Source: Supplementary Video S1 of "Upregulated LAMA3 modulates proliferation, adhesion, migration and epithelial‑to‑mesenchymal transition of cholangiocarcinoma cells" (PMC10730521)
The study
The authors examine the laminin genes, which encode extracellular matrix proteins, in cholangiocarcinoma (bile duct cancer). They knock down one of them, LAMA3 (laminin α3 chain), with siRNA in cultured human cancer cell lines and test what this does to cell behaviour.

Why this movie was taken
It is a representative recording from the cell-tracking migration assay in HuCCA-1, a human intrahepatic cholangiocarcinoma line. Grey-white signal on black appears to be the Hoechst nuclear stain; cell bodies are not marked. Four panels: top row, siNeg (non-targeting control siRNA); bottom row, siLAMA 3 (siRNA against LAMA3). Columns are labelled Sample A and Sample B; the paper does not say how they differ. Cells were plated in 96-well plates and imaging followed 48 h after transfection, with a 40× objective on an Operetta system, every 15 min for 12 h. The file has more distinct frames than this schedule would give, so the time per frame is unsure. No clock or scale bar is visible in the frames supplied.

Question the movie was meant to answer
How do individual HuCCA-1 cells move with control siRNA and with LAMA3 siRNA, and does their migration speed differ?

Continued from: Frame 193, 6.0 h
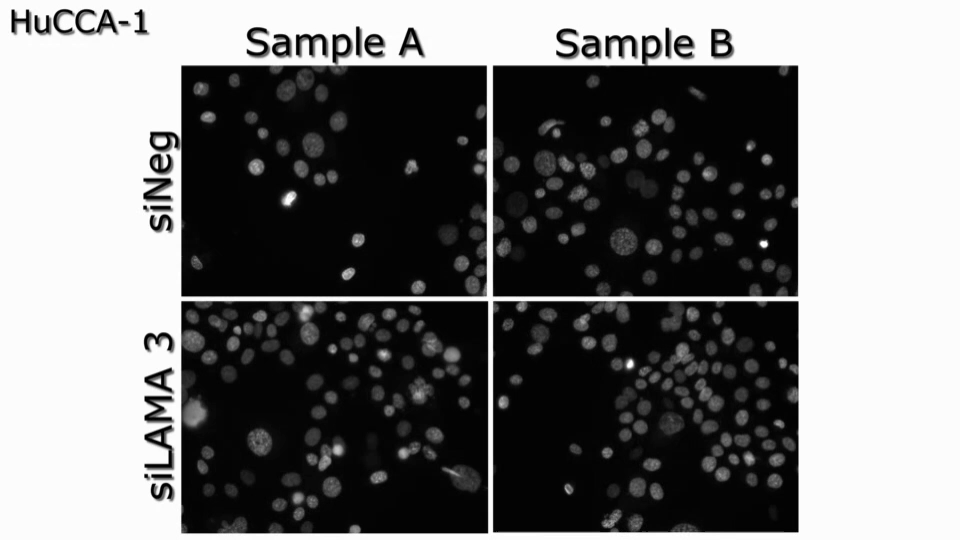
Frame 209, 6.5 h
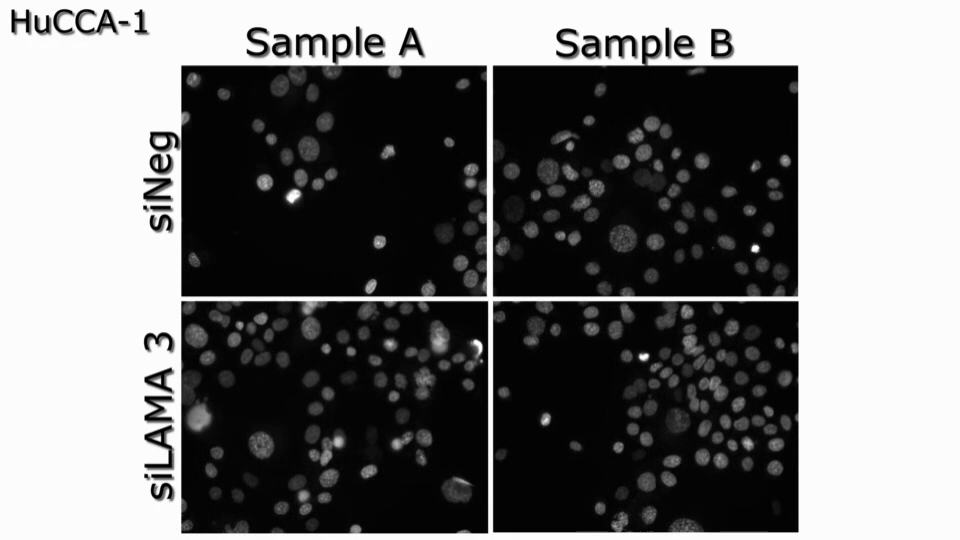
LAMA3-depleted HuCCA-1 cells make some of their longest runs yet. In knockdown Sample B, two isolated cells each cover about two and a half to three nuclear diameters over two steps on similar headings, while a third nearby moves a different way, so this is not field drift. One runner's nucleus becomes brighter and more compact, perhaps condensing or rounding up, so its track needs caution. Two control Sample A cells cover roughly two diameters, and the lobed nucleus again advances against them, so open-space runs do not suggest a motility loss.

The mitotic control cell keeps its thick, notched chromatin bar without separating, as expected while the spindle checkpoint holds anaphase.

In knockdown Sample A, an intense chromatin crescent with a small fragment appears abruptly at the border in the last step. Marginated, fragmented chromatin suggests apoptosis, probably in a loose cell that drifted in. The rod-shaped nucleus turns from end-on contact to lie across the giant nucleus and then along its rim, so its cell, alive or dead, now rides on or beneath the giant one. A rosette of lobes nearby could be one multilobed nucleus or several overlapping cells.

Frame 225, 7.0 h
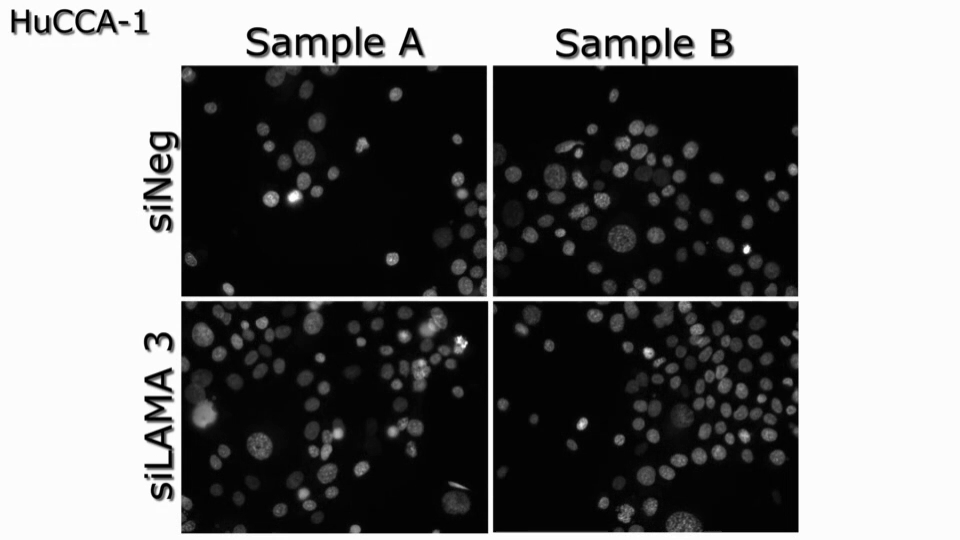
A LAMA3-depleted cell appears to be breaking down its DNA. In Sample A, the border crescent becomes an irregular hook and then a cluster of intense clumps, an order that fits apoptotic chromatin margination followed by fragmentation, probably driven by caspases and nucleases. The rod-shaped nucleus nearby slides off the giant nucleus but stays right beside its rim, so the two cells are probably still attached or overlapping. One death cannot be blamed on LAMA3 loss.

Other LAMA3-depleted cells still run: in Sample B the bright, compact nucleus advances about two and a half diameters, mostly in the first step, and passes a nearly stationary neighbour. Sustained travel makes full mitotic rounding less likely. The intense nucleus at the cluster edge loses its notch and dims without visible daughters.

In control Sample A, the lobed nucleus advances about two diameters and another cell over one, while the mitotic figure's chromatin thickens without separating. It probably remains before anaphase, held by the checkpoint, with plate tilt explaining the changed outline.

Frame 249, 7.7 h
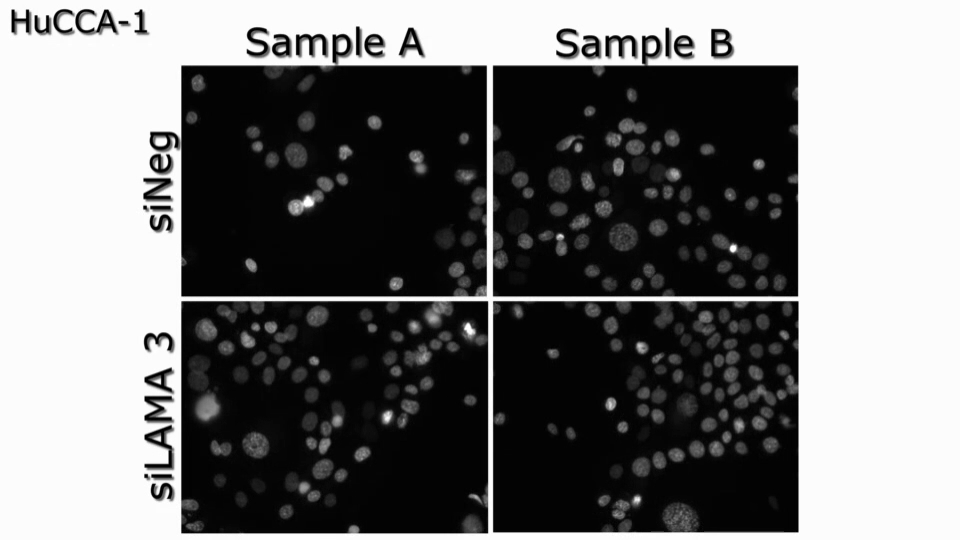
A HuCCA-1 control cell is crawling off the crowded edge with a rounded body attached. In Sample A, a textured nucleus and the smooth, slightly blurred ball touching it travel about two and a half nuclear diameters into open space and keep contact throughout. The ball's even, defocused look suggests a rounded, probably dead cell sitting above the substrate and being carried, not a second crawler. Other small cells cover over two diameters on different headings.

The mitotic control cell's thick bar becomes three-lobed, then shrinks to a smaller, pointed mass without separated daughters, as neighbouring nuclei close up beside it. A tripolar spindle could give three lobes, but a tilted plate or early death also fits, so simple metaphase waiting is now less secure. In control Sample B, the pyknotic-looking ball comes to rest against an elongated nucleus, and a small nucleus elsewhere shrinks to a second bright dot.

LAMA3-depleted cells still run: Sample B's bright nucleus moves over two diameters toward the cluster, while at the cluster's foot an interphase-looking nucleus collapses within one step into a small intense body, as in sudden apoptotic condensation. In Sample A, the fragmented chromatin draws into a denser mass, consistent with late apoptosis. The giant nucleus there travels about one diameter with the rod-shaped nucleus moving and bending beside it, and the rod keeps the Hoechst content of a whole small nucleus. It is therefore a deformed nucleus attached to that cell, not loose fragments.

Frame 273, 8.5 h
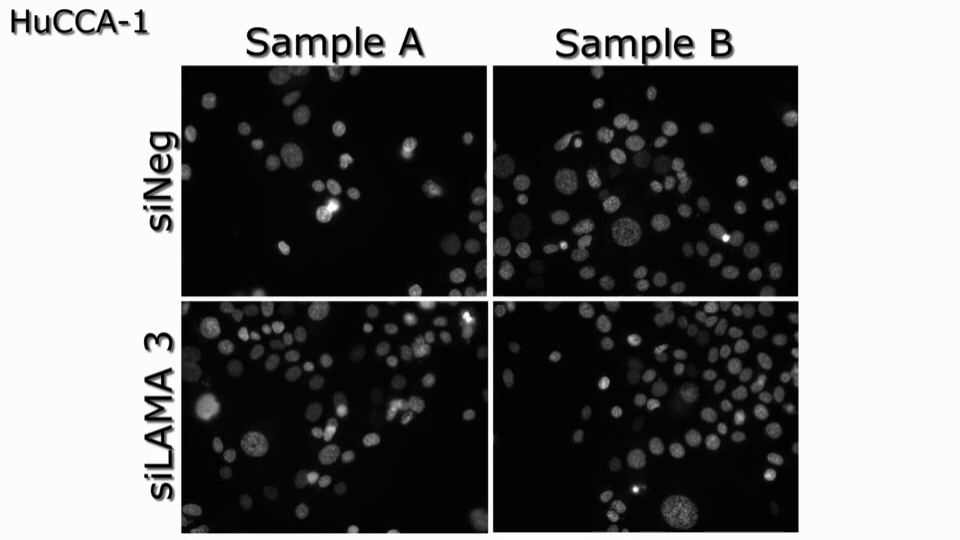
HuCCA-1 control cells continue to disperse, and one probably carries a dying neighbour with it. In Sample A, the compact, intense mass and the round nucleus beside it move together by more than one nuclear diameter, while adjoining small nuclei fall away and the giant nucleus barely shifts. Shared travel suggests adhesion or overlap. With no separated chromosome sets, death now looks more likely than mitotic arrest, although abnormal mitosis remains possible. Nearby, one cell covers over two diameters, opposite to several others, while the lobed nucleus, earlier a runner, nearly pauses.

LAMA3-depleted cells rearrange too. In Sample A, an overlapping group resolves into a row of separate small nuclei, so the cells probably slid apart. The intense, tapering nucleus loses its brightness among neighbours; mitotic exit or a focal change could explain this. In Sample B, the bright runner advances over one diameter, and the beaded line of nuclei at the cluster edge loosens. A bright body below it shrinks to a small round dot, favouring pyknosis over division.

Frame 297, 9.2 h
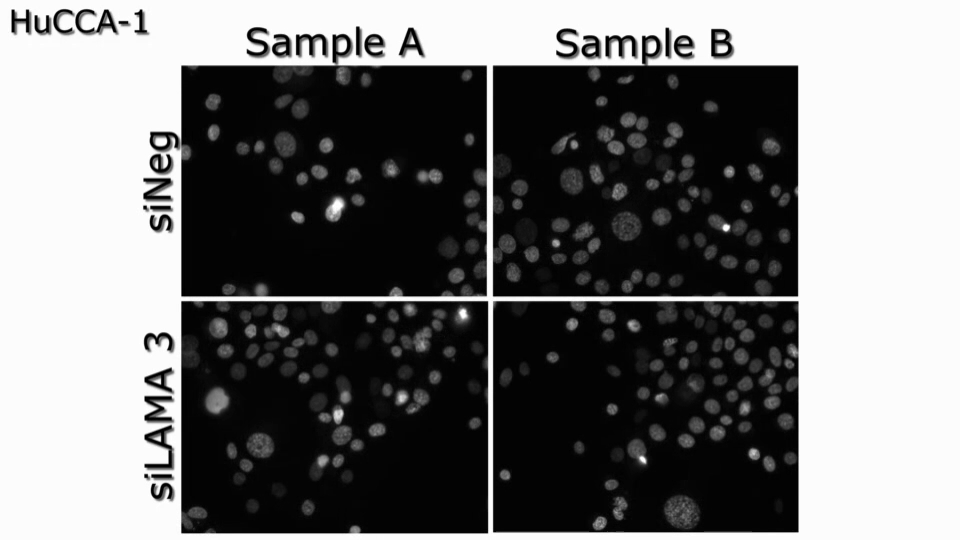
A LAMA3-depleted HuCCA-1 cell makes the most striking run of this interval. In knockdown Sample B, the bright runner travels more than four nuclear diameters along the margin of the cluster in three steps on one nearly straight heading, while a lone neighbour in the open stays put. Losing LAMA3 therefore leaves this cell able to hold polarity and move fast. In the same field, the pyknotic-looking dot shifts about two diameters and comes to rest against a nucleus, as a loose dead cell caught by a neighbour would, and another cell enters the open space from the border.

Control cells keep crawling while still attached to what are probably dying neighbours. In Sample A, a nucleus and the blurred, rounded body beside it move together through about two nuclear diameters, then veer onto a new heading while keeping contact, which suggests adhesion or partial overlap. The intense mass I called probably dying now lies more squarely over its partner nucleus. In other epithelia, cells engulf apoptotic neighbours, but Hoechst alone cannot show uptake here. An irregular nucleus travels over two diameters in the opposite direction, and a lone cell advances steadily about two diameters toward the dying pair.

In knockdown Sample A, the fragmented chromatin draws into one smaller mass, consistent with late apoptosis, while an elongated bright nucleus becomes compact, either dying or entering mitosis. Most nuclei there share a slight drift, which is not migration.

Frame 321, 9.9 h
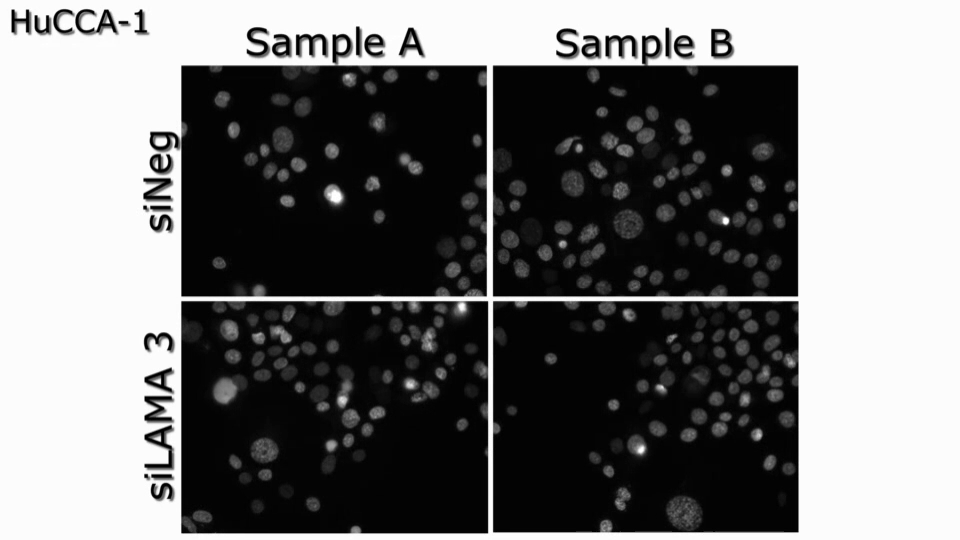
HuCCA-1 cells keep crawling with probably dying cells attached. In control Sample A, the intense mass sweeps across its partner nucleus, from one end to the other, without leaving it. That fits a dead cell sliding over its neighbour's surface, or being carried inside as the cell turns; Hoechst cannot tell which. No chromosome sets separate, again favouring death over mitosis. The small cell beside them moves off by more than a diameter. An irregular nucleus covers about three diameters on a steady heading, and another cell leaves the border for open space, so polarity is being maintained.

In knockdown Sample B, the pyknotic-looking dot goes from touching its neighbour's nucleus to overlapping it, consistent with capture or early engulfment. Other cells change position in the open space, so LAMA3-depleted cells remain motile. In knockdown Sample A, the elongated bright nucleus shifts about a diameter without resolving daughters, so its fate is still open.

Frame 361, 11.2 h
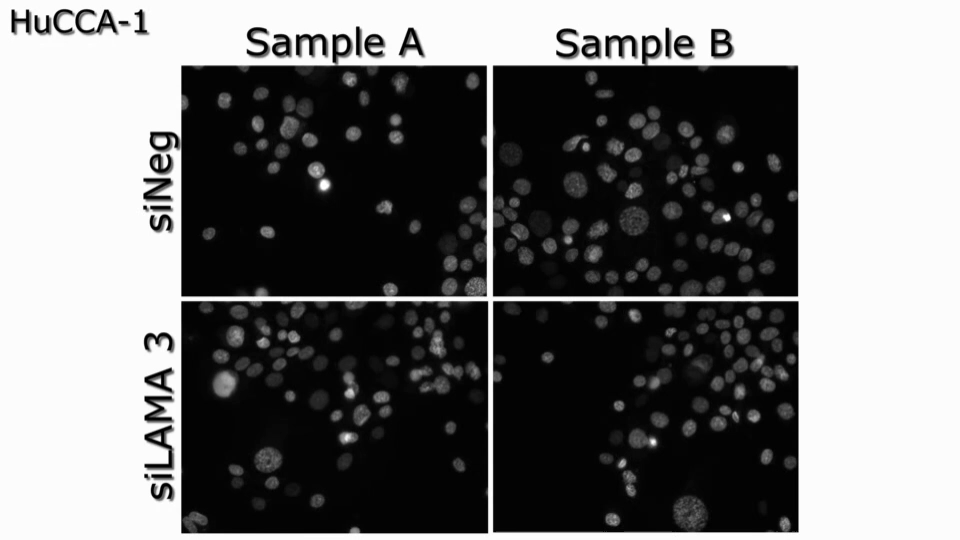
HuCCA-1 cells are carrying dying neighbours at their edges. In control Sample A, the intense chromatin slides off its partner's nucleus and rounds into a smooth ball, as expected of pyknosis, yet stays in contact while both move about one diameter. In knockdown Sample B, the pyknotic-looking dot crosses its neighbour's nucleus and emerges beside it. This weakens my early-engulfment reading: surface adhesion explains both, although a corpse in a vacuole could also shift past the nucleus. Control Sample B's crescent nucleus remains the better engulfment candidate.

Control Sample A cells run steadily for two to three diameters on diverging headings, and a touching pair travels while rotating. Its giant nucleus becomes angular and notched, probably squeezed by neighbours. Control Sample B mostly shifts less, though one textured nucleus covers about two diameters.

LAMA3-depleted cells move modestly now, even Sample B's isolated cell, but their earlier runs caution against calling this a knockdown effect. In Sample A, the elongated bright nucleus dims without resolving daughters, leaving mitotic exit or a focus change possible.

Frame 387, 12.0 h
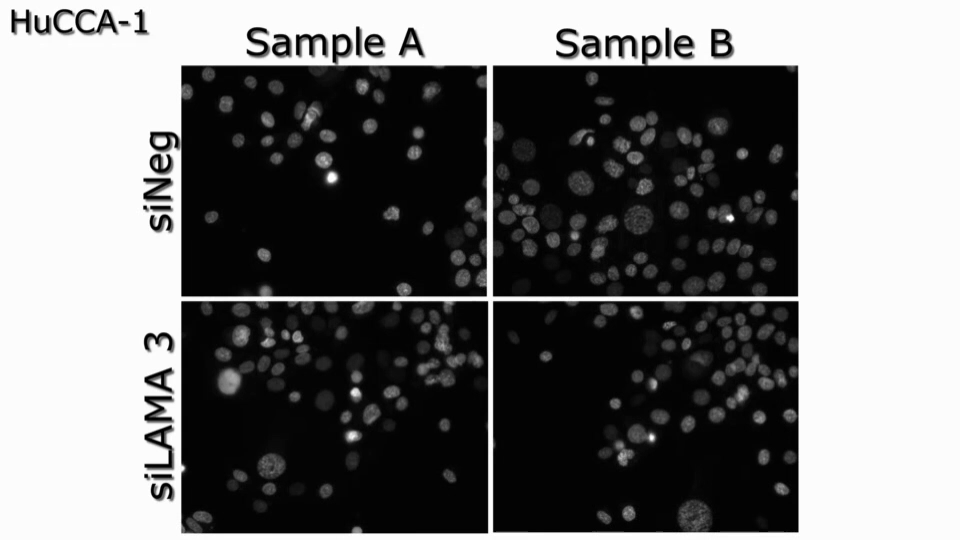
HuCCA-1 cells end the recording still motile in both conditions. In control Sample A, the notched nucleus narrows and brightens as it draws between two dim neighbours, which supports squeezing or overlap as its cell pushes through a tight gap. A lone cell there crawls nearly two diameters through open space, a nucleus and its blurred, rounded companion move together by more than one, and the dead, compact ball still travels with its partner, favouring firm adhesion. Control Sample B mostly shares a slight drift, and its crescent nucleus persists.

LAMA3-depleted cells also rearrange. In Sample B, a short row of nuclei closes into an overlapping clump, and cells enter the open space from the border, while the isolated cell hardly moves. In Sample A, the elongated bright nucleus that dimmed earlier stays dim, so death is not shown and mitotic exit or a focus change remains possible. A different bright nucleus, in a short file of overlapping cells, becomes compact and intense, either dying or entering mitosis.

LAMA3 knockdown therefore does not abolish migration here. Unequal crowding, drift and the small number of fields mean any speed difference needs quantified tracks from many cells.

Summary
HuCCA-1 cells crawl by protruding, gripping matrix through integrins and pulling forward. Laminin-332, which contains the LAMA3-encoded chain, is one such matrix ligand in other epithelia and can either anchor cells or support their motility (PMC3341393). Hoechst shows only nuclei, so adhesion, matrix and knockdown itself go unseen.

Individual cells in both conditions moved throughout, on headings that were often persistent but differed between neighbours. Control Sample A cells ran one to three nuclear diameters through open space (2.5–5.5 h). LAMA3-depleted cells ran about three diameters in free space (5.0 and 6.5–7.7 h), one covered more than four along a cluster margin (8.5–9.2 h), and their clusters also advanced together, opening gaps behind them. Large nuclei moved more slowly on average, yet one giant in knockdown Sample B travelled far with its cluster (3.0–12.0 h).

One weakly stained LAMA3-depleted cell divided cleanly: chromosome ring at 1.5 h, metaphase plate between images, separated sets by 2.0 h, two daughter nuclei by 2.5 h. At least five condensed figures in control Sample B instead became single nuclei (0.7–3.7 h), as did one in knockdown Sample B. Cells probably died in both conditions: fragmenting chromatin in knockdown Sample A (6.5–7.0 h), sudden collapse to a dot in knockdown Sample B (7.7–8.5 h), and compact balls in both control samples.

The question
Partly. The movie shows how the cells move: both populations crawl individually, with uneven, often persistent paths, and LAMA3-depleted cells keep this ability. It shows no consistent speed difference. The 49 images fit one every 15 min for 12 h, and automatic linking of nuclei, relative to local field motion, gives median displacements of about 0.9 and 0.7 nuclear diameters per hour in control Samples A and B, against 0.8 and 0.9 in knockdown Samples A and B. The spread within a condition exceeds any difference between conditions. These values are approximate: linking was not checked cell by cell, and subtracting the field median removes the knockdown clusters' shared advance. Crowding also differs and changes, since control Sample B fills while knockdown Sample B clears a large open area. One field per sample cannot exclude a modest effect. Drift-corrected tracks from many cells, matched for local density, are needed.

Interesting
First, mitosis often failed. The cell that divided had roughly a quarter of the Hoechst signal of two control figures that failed. Dye and light damage could explain this: a related Hoechst dye causes light-dependent segregation errors and anaphase bridges (PMC10509460). Higher ploidy in the bright cells could explain it too. I am confident of the outcomes and unsure of the cause. Low-light H2B and tubulin imaging without Hoechst, with DNA-content measurement, would separate them.

Second, two equal nuclei in knockdown Sample A became teardrops with facing tails as they moved apart (4.2–5.5 h), and one then narrowed to a rod with the same Hoechst content. A chromatin bridge pulled by two crawling cells is likely, since bridged nuclei are under tension in other human cells (PMC12528419), but the middle of the link is not visible. Lamin and BAF or LAP2 labelling would test this.

Third, one control Sample B nucleus stays bent around a compact body in a dark space from about 2.5 to 12.0 h. A crescent nucleus around a vacuole is typical of entosis (PMC10907354). I am moderately sure, since uptake of a dead cell or an overlying cell could look similar, and the nucleus partly straightens later. Elsewhere, condensed balls ride beside live nuclei in control Samples A and B and knockdown Sample B, where adhesion and uptake are equally open. Membrane labelling with confocal stacks, LAMP1, and a pH-sensitive corpse dye would separate these.

